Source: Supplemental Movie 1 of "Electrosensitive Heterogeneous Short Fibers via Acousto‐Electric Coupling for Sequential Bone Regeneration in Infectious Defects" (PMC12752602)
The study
The authors make short-fibre scaffolds carrying iron-doped barium titanate (piezoelectric) and graphene oxide (conductive), drive them with ultrasound of different intensities, and test the effects on bacteria, on bone marrow-derived mesenchymal stem cells (BMSCs) from 4-week-old male SD rats, and on infected bone defects in rats.

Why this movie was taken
It is one of four movies described together as real-time imaging of calcium ions under different parameters, recorded in BMSCs with a live-cell imaging system. Green is a fluorescent calcium probe, brighter when intracellular calcium rises; the probe is probably Fluo-4 AM, which the methods use elsewhere, but it is not named for the movies. Single field, one channel, 61 frames. The intensities used in the study are 0 (control), 0.5, 1 and 1.5 W/cm² (1 MHz, 50% duty cycle); which one this movie shows is not stated, nor when ultrasound was applied or whether scaffold was present. No clock or scale bar; frame interval not given.

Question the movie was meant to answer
Does the calcium signal in BMSCs change over time under this condition, and if so in which cells and how often?

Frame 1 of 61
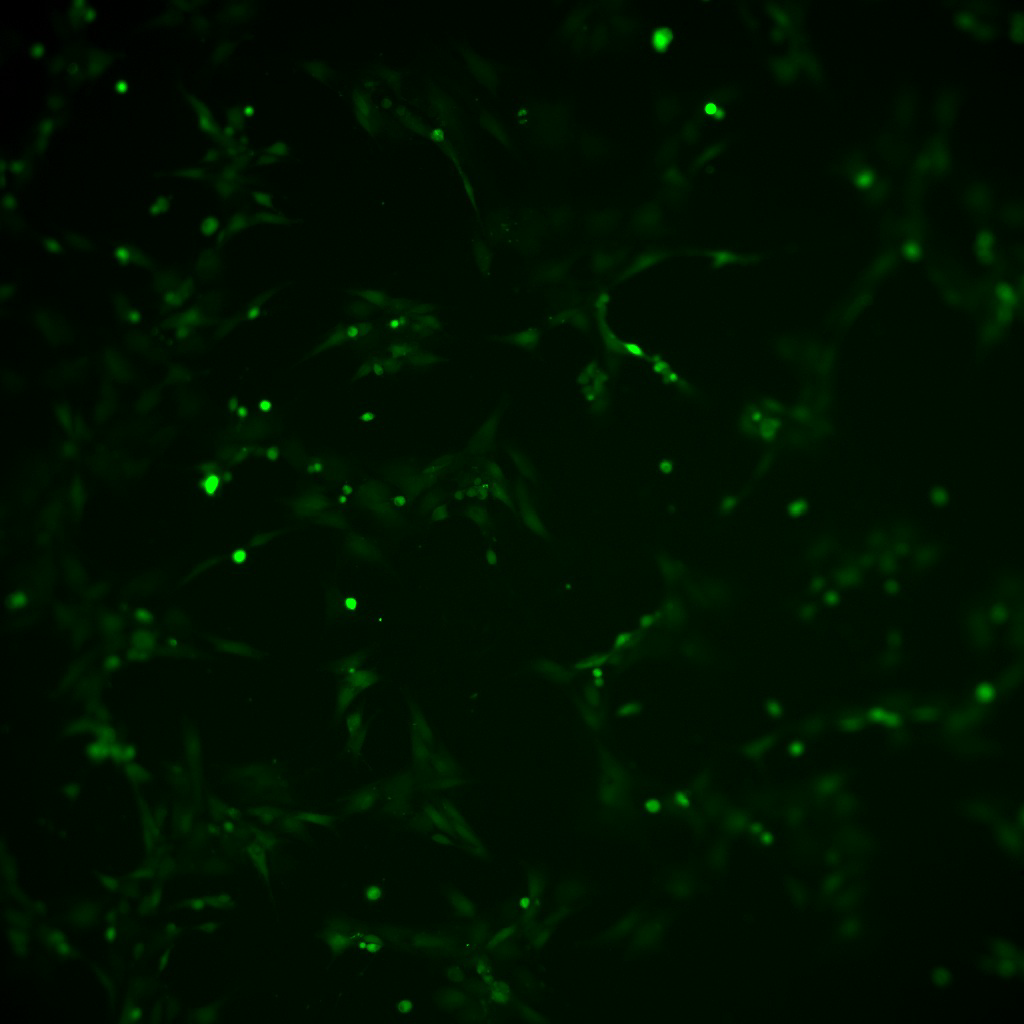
These BMSCs are adherent stromal cells that hold cytosolic calcium near 100 nM, against millimolar levels outside and a large store in the endoplasmic reticulum. From other work, ultrasound or membrane depolarisation can open mechanosensitive channels such as Piezo1 or voltage-gated calcium channels, and IP3 receptors can then release the store; SERCA and plasma membrane pumps bring the level back down. Repeated transients of this kind can feed calcineurin and CaMKII signalling toward osteogenic genes. The movie asks whether such transients occur here, in which cells and how often, though the ultrasound condition is not stated.

At the start, most spread, spindle-shaped cells carry a dim, even calcium-probe signal, as expected of cells at rest. They lie in loose clusters and end-to-end strands, where neighbours could share signals through gap junctions, although that coupling is not shown. The brightest cells are mostly small and round. They may have high calcium, but a rounded cell is also thicker and concentrates dye, and some are probably detaching or dying cells that can no longer pump calcium out. With a single-wavelength probe, one frame cannot separate these, so only changes within the same cell will count. Cells toward one side are blurred, probably lying out of focus, so their signals are less reliable.

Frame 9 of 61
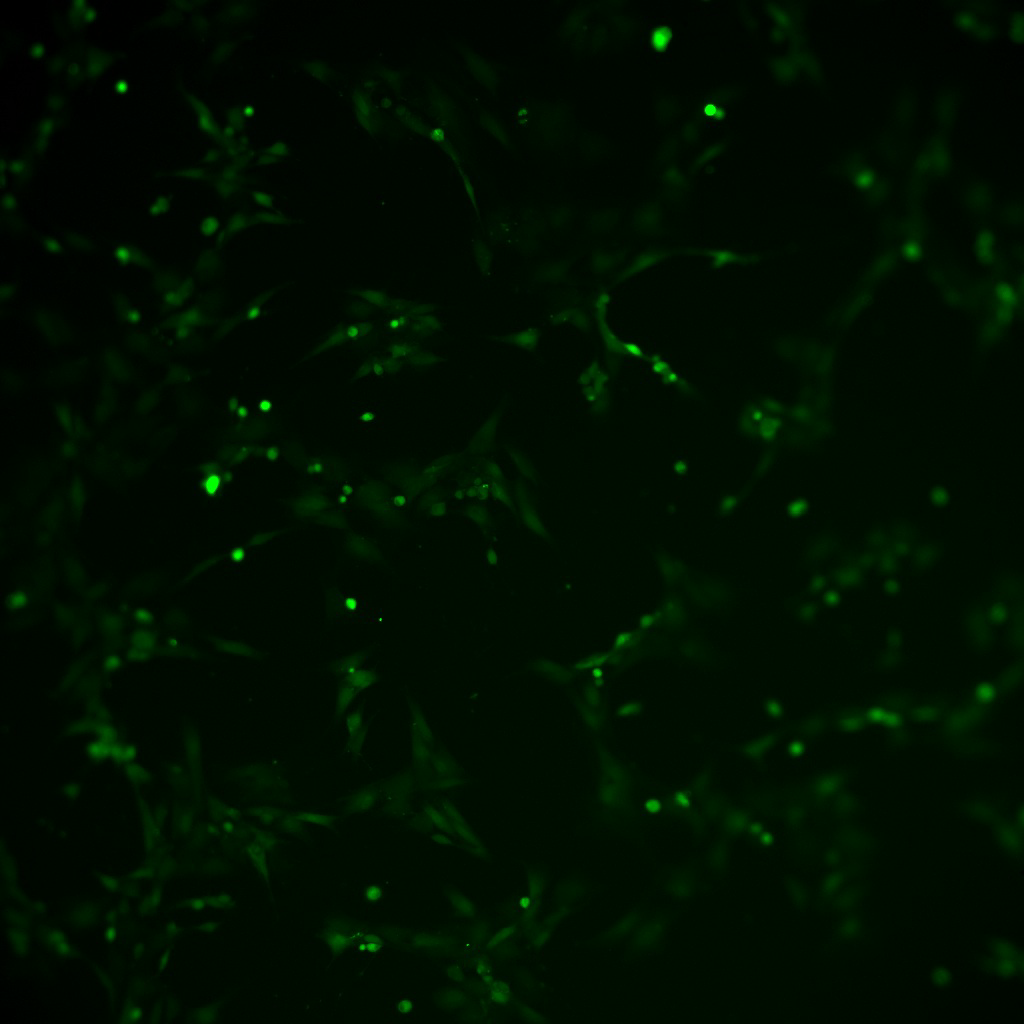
Most BMSCs stay at rest over this interval: the spread, spindle-shaped cells keep the same dim probe signal and no wave passes along the strands, so influx and pumping appear balanced in them. A few cells do change, each on its own.

One bright cell body within the curved strand brightens slightly at frame 2, loses about a quarter of its signal by frame 4, then levels off while the cells beside it hold steady or rise slightly. A quick fall to a plateau looks more like pumps clearing a calcium rise than like bleaching or dye leak, although focus could contribute. A cell in the upper left corner flashes for one frame, at frame 6, rising by over a third and returning at once without moving, as expected of a brief store release or influx. Some isolated round cells also fade, which in loosely attached cells could be falling calcium or leaking dye.

No neighbour follows any of these, so there is no sign of calcium spreading through gap junctions here. One isolated round cell shifts sideways and dims as it goes, which supports the earlier suggestion that some round cells are only weakly attached.

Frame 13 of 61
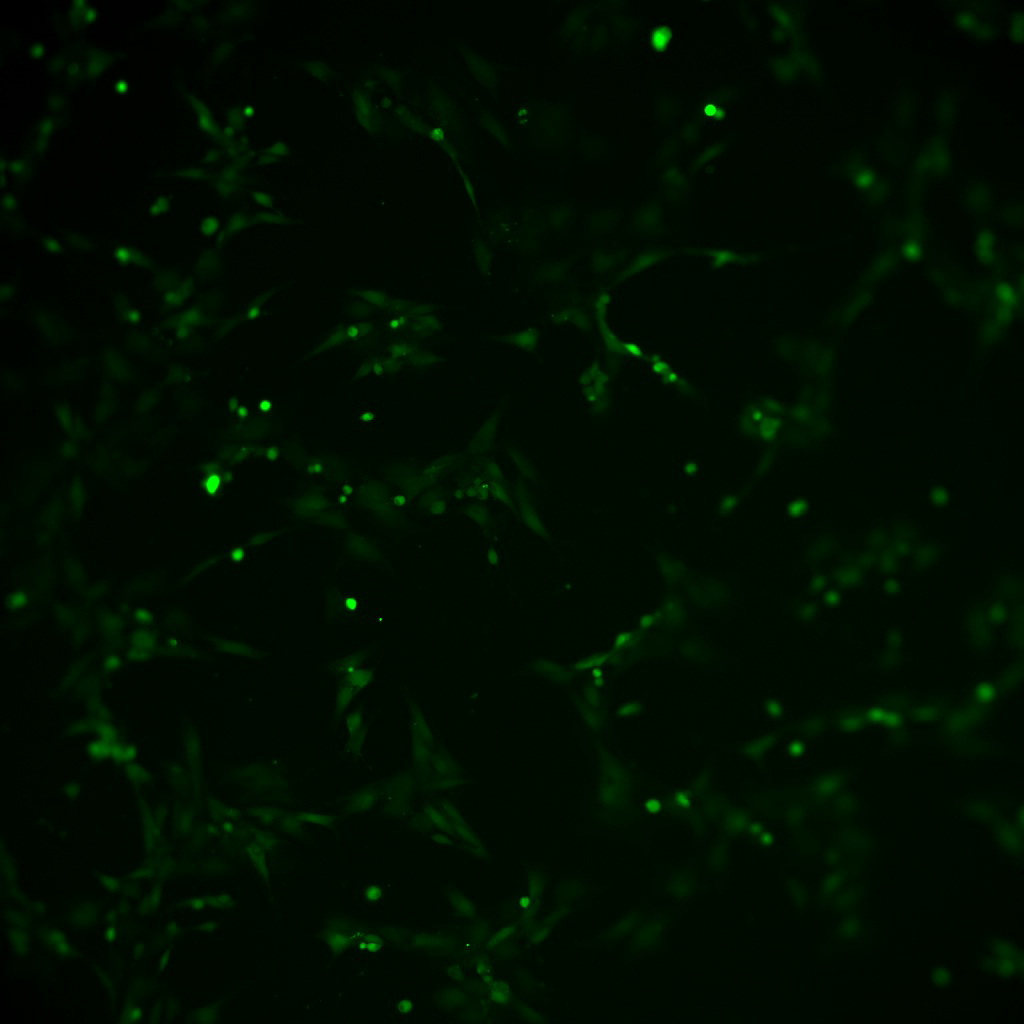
Nearly all the BMSCs remain at rest: the spindle-shaped cells in the clusters and strands keep the same probe signal, so neither a synchronised response nor a calcium wave appears. If ultrasound is on during this stretch, it is not raising calcium detectably across the population.

One small round body, tucked beside the branch point of a strand, flashes. It brightens by nearly half at frame 10 and is back to its earlier level at frame 11, while the elongated cells touching it hold steady. Its size and position do not change, so a brief calcium rise, from store release or influx and then pumping, fits better than tilting or dye loss. It may be a small cell or a bleb still holding dye, so it need not represent the spread cells.

An isolated round cell changes more slowly: it brightens by about a third over frames 9 to 12 and has begun to fall by frame 13, again without a responding neighbour. The cell in the upper left corner also brightens again at frame 13, so its activity may repeat.

The drifting round cell keeps moving in one direction and is probably detached and carried by the medium, since crawling BMSCs normally spread and polarise.

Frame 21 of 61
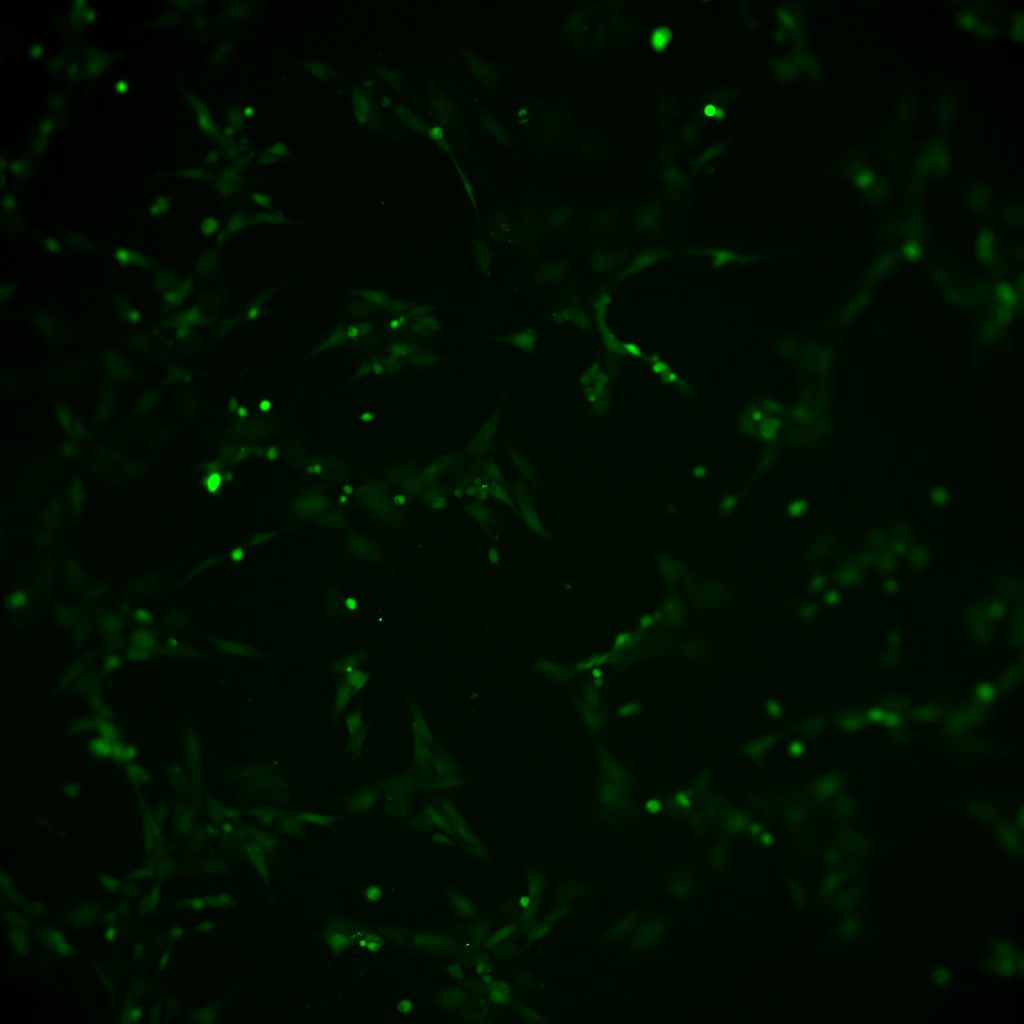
Most BMSCs still hold calcium at a steady baseline: the spindle-shaped cells in the clusters and strands keep the same probe signal, with no shared rise and no wave.

The exception is the small round body beside the strand's branch point, which flashes a second time. It brightens by about half at frame 16, is mostly back by frame 17 and reaches baseline by frame 18, much like its flash at frame 10. A repeated rise of similar size and duration in a body that does not move strengthens the case for true calcium transients, probably repeated store release through IP3 receptors or brief influx followed by pumping. In cultured human mesenchymal stem cells, spontaneous calcium oscillations are asynchronous and appear in only some cells (PMC5397732), so such a pattern does not require ultrasound. The elongated cells touching it do not follow, so the rise stays local.

The isolated round cell that peaked at frame 12 falls to a steady level by about frame 15, which completes a slower transient. The drifting round cell slows down and dims further, which fits passive movement with drift out of focus or loss of dye.

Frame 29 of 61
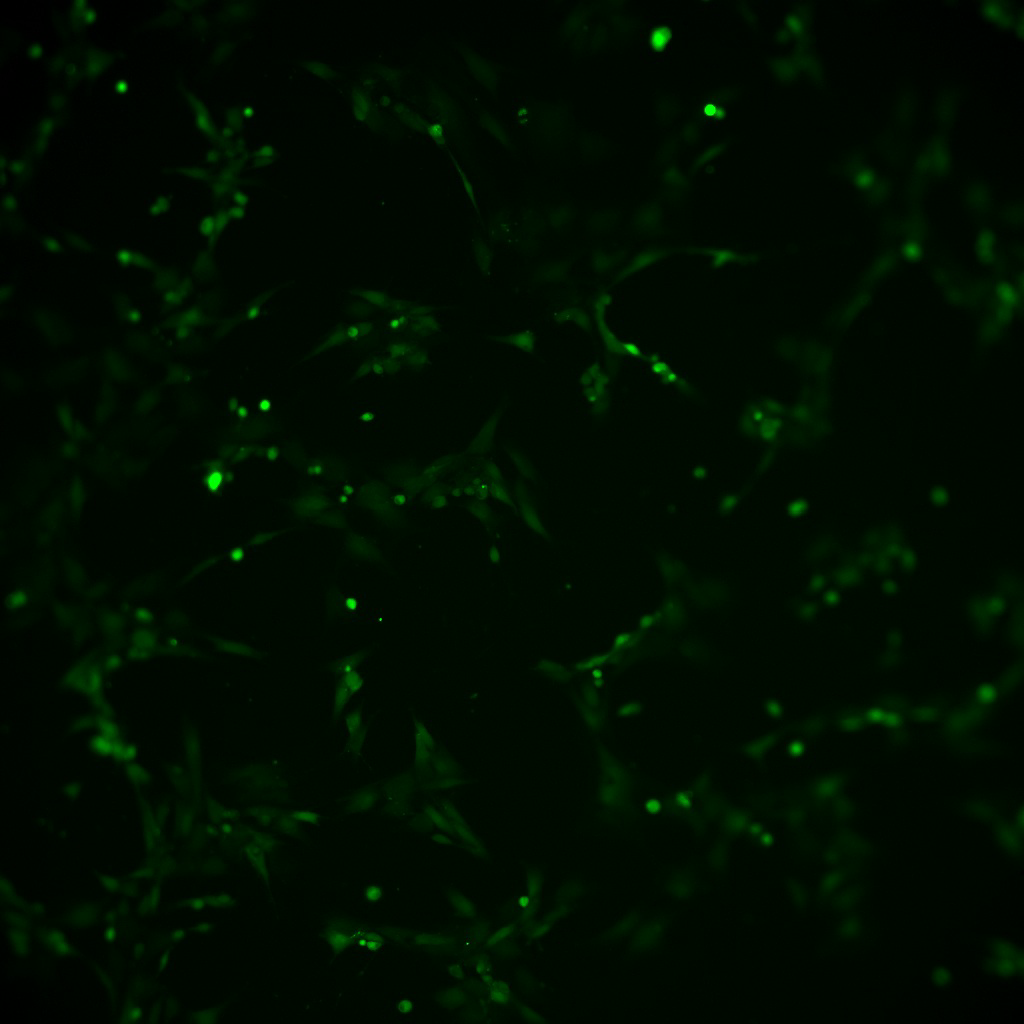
Several BMSCs are now pulling in and losing spread shape, mostly without firing calcium transients. In the upper cluster, an elongated cell holds its long process through about frame 22, then shortens it over the next few frames into a compact body, and a neighbouring cell is drawn inward with it. A spindle cell in the lower cluster also shortens its tip, and cells in at least two other clusters gather more tightly.

Actomyosin tension is probably outpulling weakening focal adhesions. Calcium can drive this through calmodulin and myosin light-chain kinase, but no flash precedes these retractions; Rho-kinase signalling, light damage or poor attachment could also explain them. The compacted cells look brighter at least partly because the same dye fills a thicker body. The dense strand at the left of the field may differ: at frame 29 a broad cell on its outer edge begins to brighten just as it starts to pull in.

Elsewhere, calcium activity stays within single cells. The cell in the upper left corner brightens by roughly 30% at frame 24 and again at frame 29, and the small body beside the branch point shows a weaker peak at frame 25. Most other spread cells stay at baseline, with no wave or synchronised rise.

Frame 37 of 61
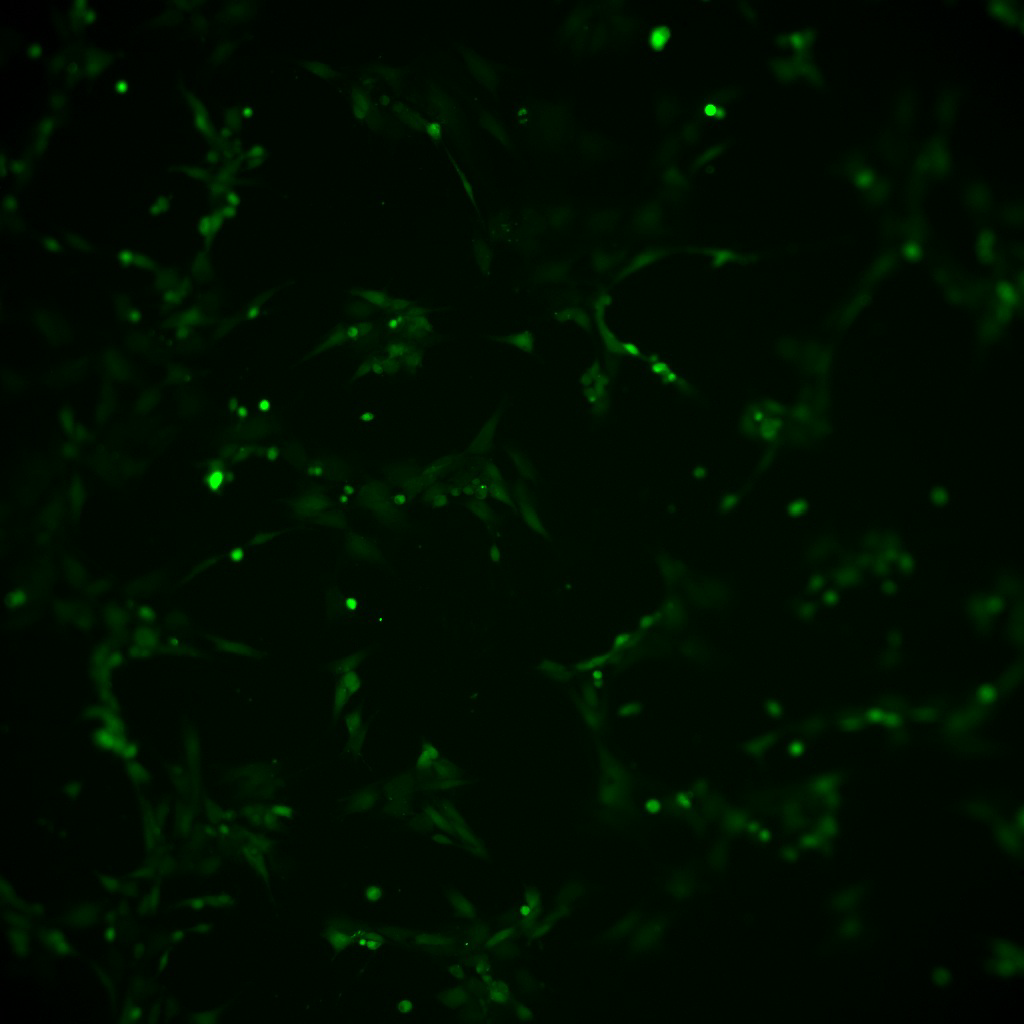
A calcium wave runs along part of the dense BMSC strand at the left of the field while that strand contracts. The broad cell on its outer edge, already brightening at frame 29, rises severalfold by frames 30 to 31 as it is drawn into a narrower, straighter cord. By frames 31 to 32 at least eight cell bodies on both sides of it brighten, some to about twice their level, and nearly all are back to baseline by about frame 37 although the strand stays compact.

A round neighbour that barely moves also doubles and recovers, so thickening or lifting through focus cannot explain the whole event. The order, one cell first and then its neighbours, is what a signal passed between cells would produce. In other cells such waves travel by gap junctions or released ATP (PMC12153901); this movie cannot tell which. Calcium may have driven the pull through myosin light-chain kinase, or the pull may have opened stretch-activated channels; both start at nearly the same frame.

Elsewhere, a tapered cell in the lower cluster shortens its tip into a compact body that stays bright, and blurred cells in the lower right gather into an arc from about frame 31, probably as adhesions fail. The wave does not reach other clusters, and most other BMSCs keep a steady baseline.

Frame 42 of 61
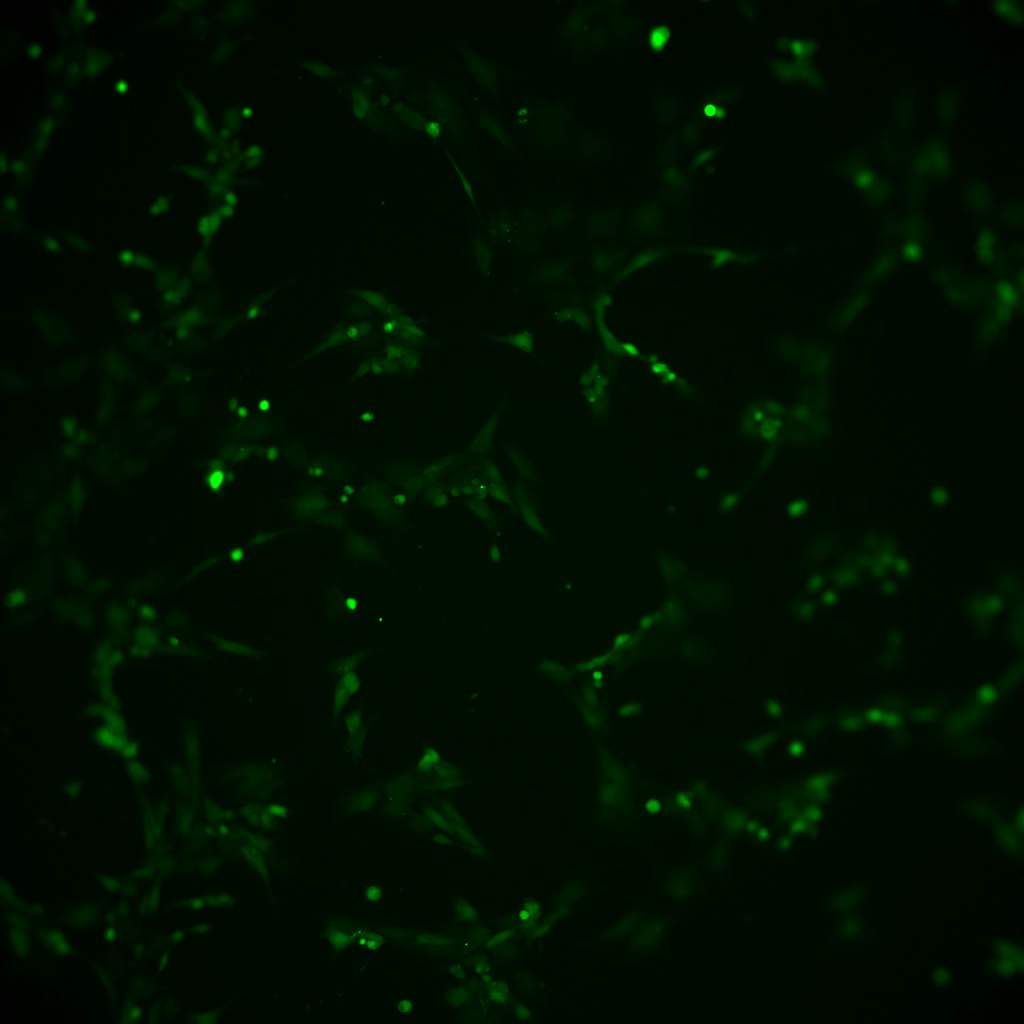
The BMSCs keep contracting cluster by cluster, without a shared calcium response. In the lower-right arc, the outer cells are pulled toward the cluster's interior, mostly over frames 37 to 40, and the curved edge straightens into a compact row. Their signal rises little as they move, which suggests tension and failing adhesion rather than a large calcium rise, although blur could hide a small one.

A different cluster, between the upper and central ones, does show a calcium-like flash. A cell on its contracting edge brightens to more than twice its level at frame 39, a neighbour rises more weakly in the same frame, and both fall back over the next two or three frames although the edge stays tight. The edge had begun to draw in before the peak, so stretch-activated influx or store release during the pull, followed by pumping, is a reasonable reading. Packing alone would not reverse so fast, but cells sliding over one another could add to the peak. Cells deeper in this cluster do not follow, so the event stays smaller than the left strand's wave.

A cell in the bottom cluster also rounds up. The left strand stays compact without brightening again, and most spread cells elsewhere remain at baseline.

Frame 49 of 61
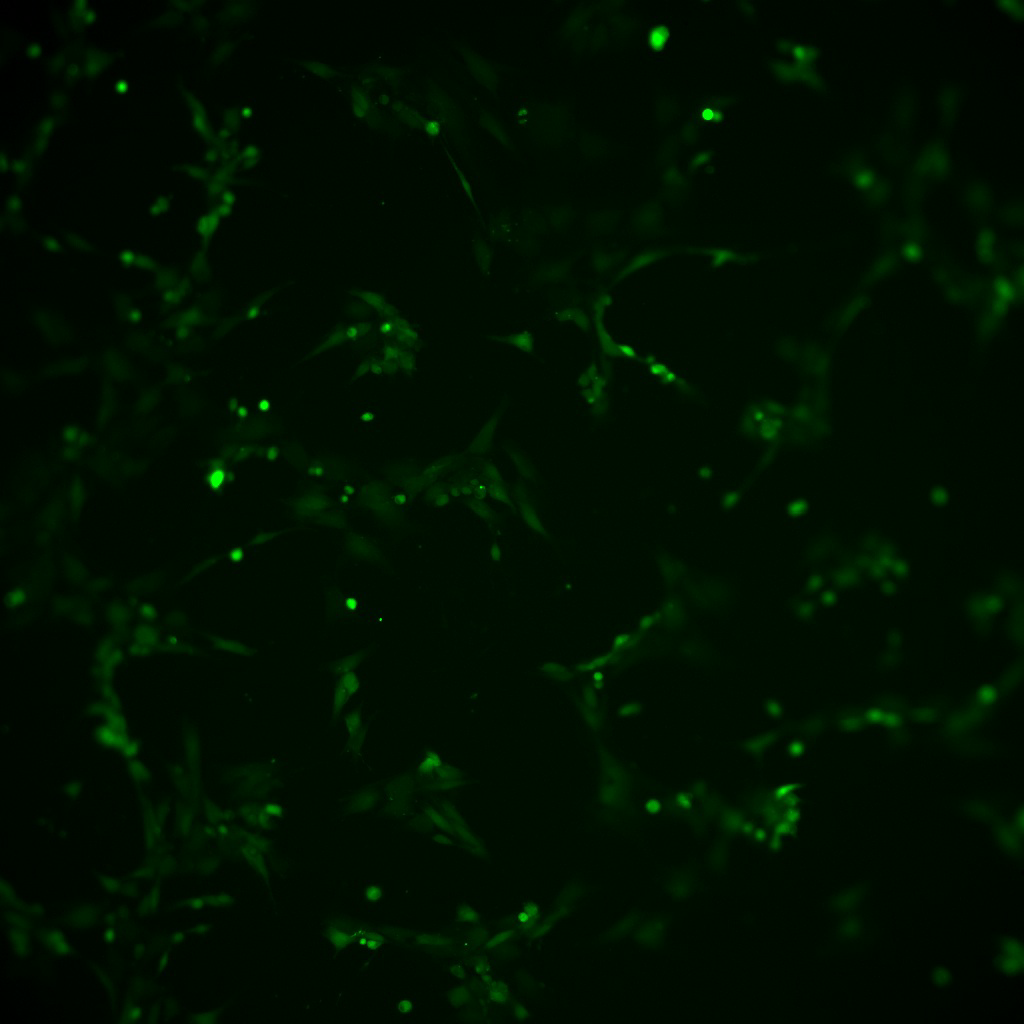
One BMSC in the central strand fires a clear calcium transient while the lower-right cluster keeps contracting. The second cell along that strand brightens by about half at frame 47, is nearly back at frame 48 and is at baseline by frame 49. It neither moves nor changes shape, so thickness and focus are poor explanations; brief store release or influx followed by pumping fits best. The cells joined to it end to end do not respond, so coupling here is weak or the rise too small to pass on.

In the lower-right cluster, the outer edge is drawn further inward toward the connected strand and seems to be peeling off the substrate. From about frame 44 its cells change from soft blurs into crisp, brighter bodies, with the cell at the tip brightest. Because their outlines sharpen as they brighten, the cells are probably lifting into the focal plane as actomyosin tension overcomes their adhesions. Calcium entry through stretch-activated channels could add to the signal, but the tip cell only grows brighter to frame 49 with no falling phase, so a transient is not established there.

A spindle cell near the left strand shortens its tip without a flash. Most spread cells stay at baseline and no wave leaves the contracting cluster.

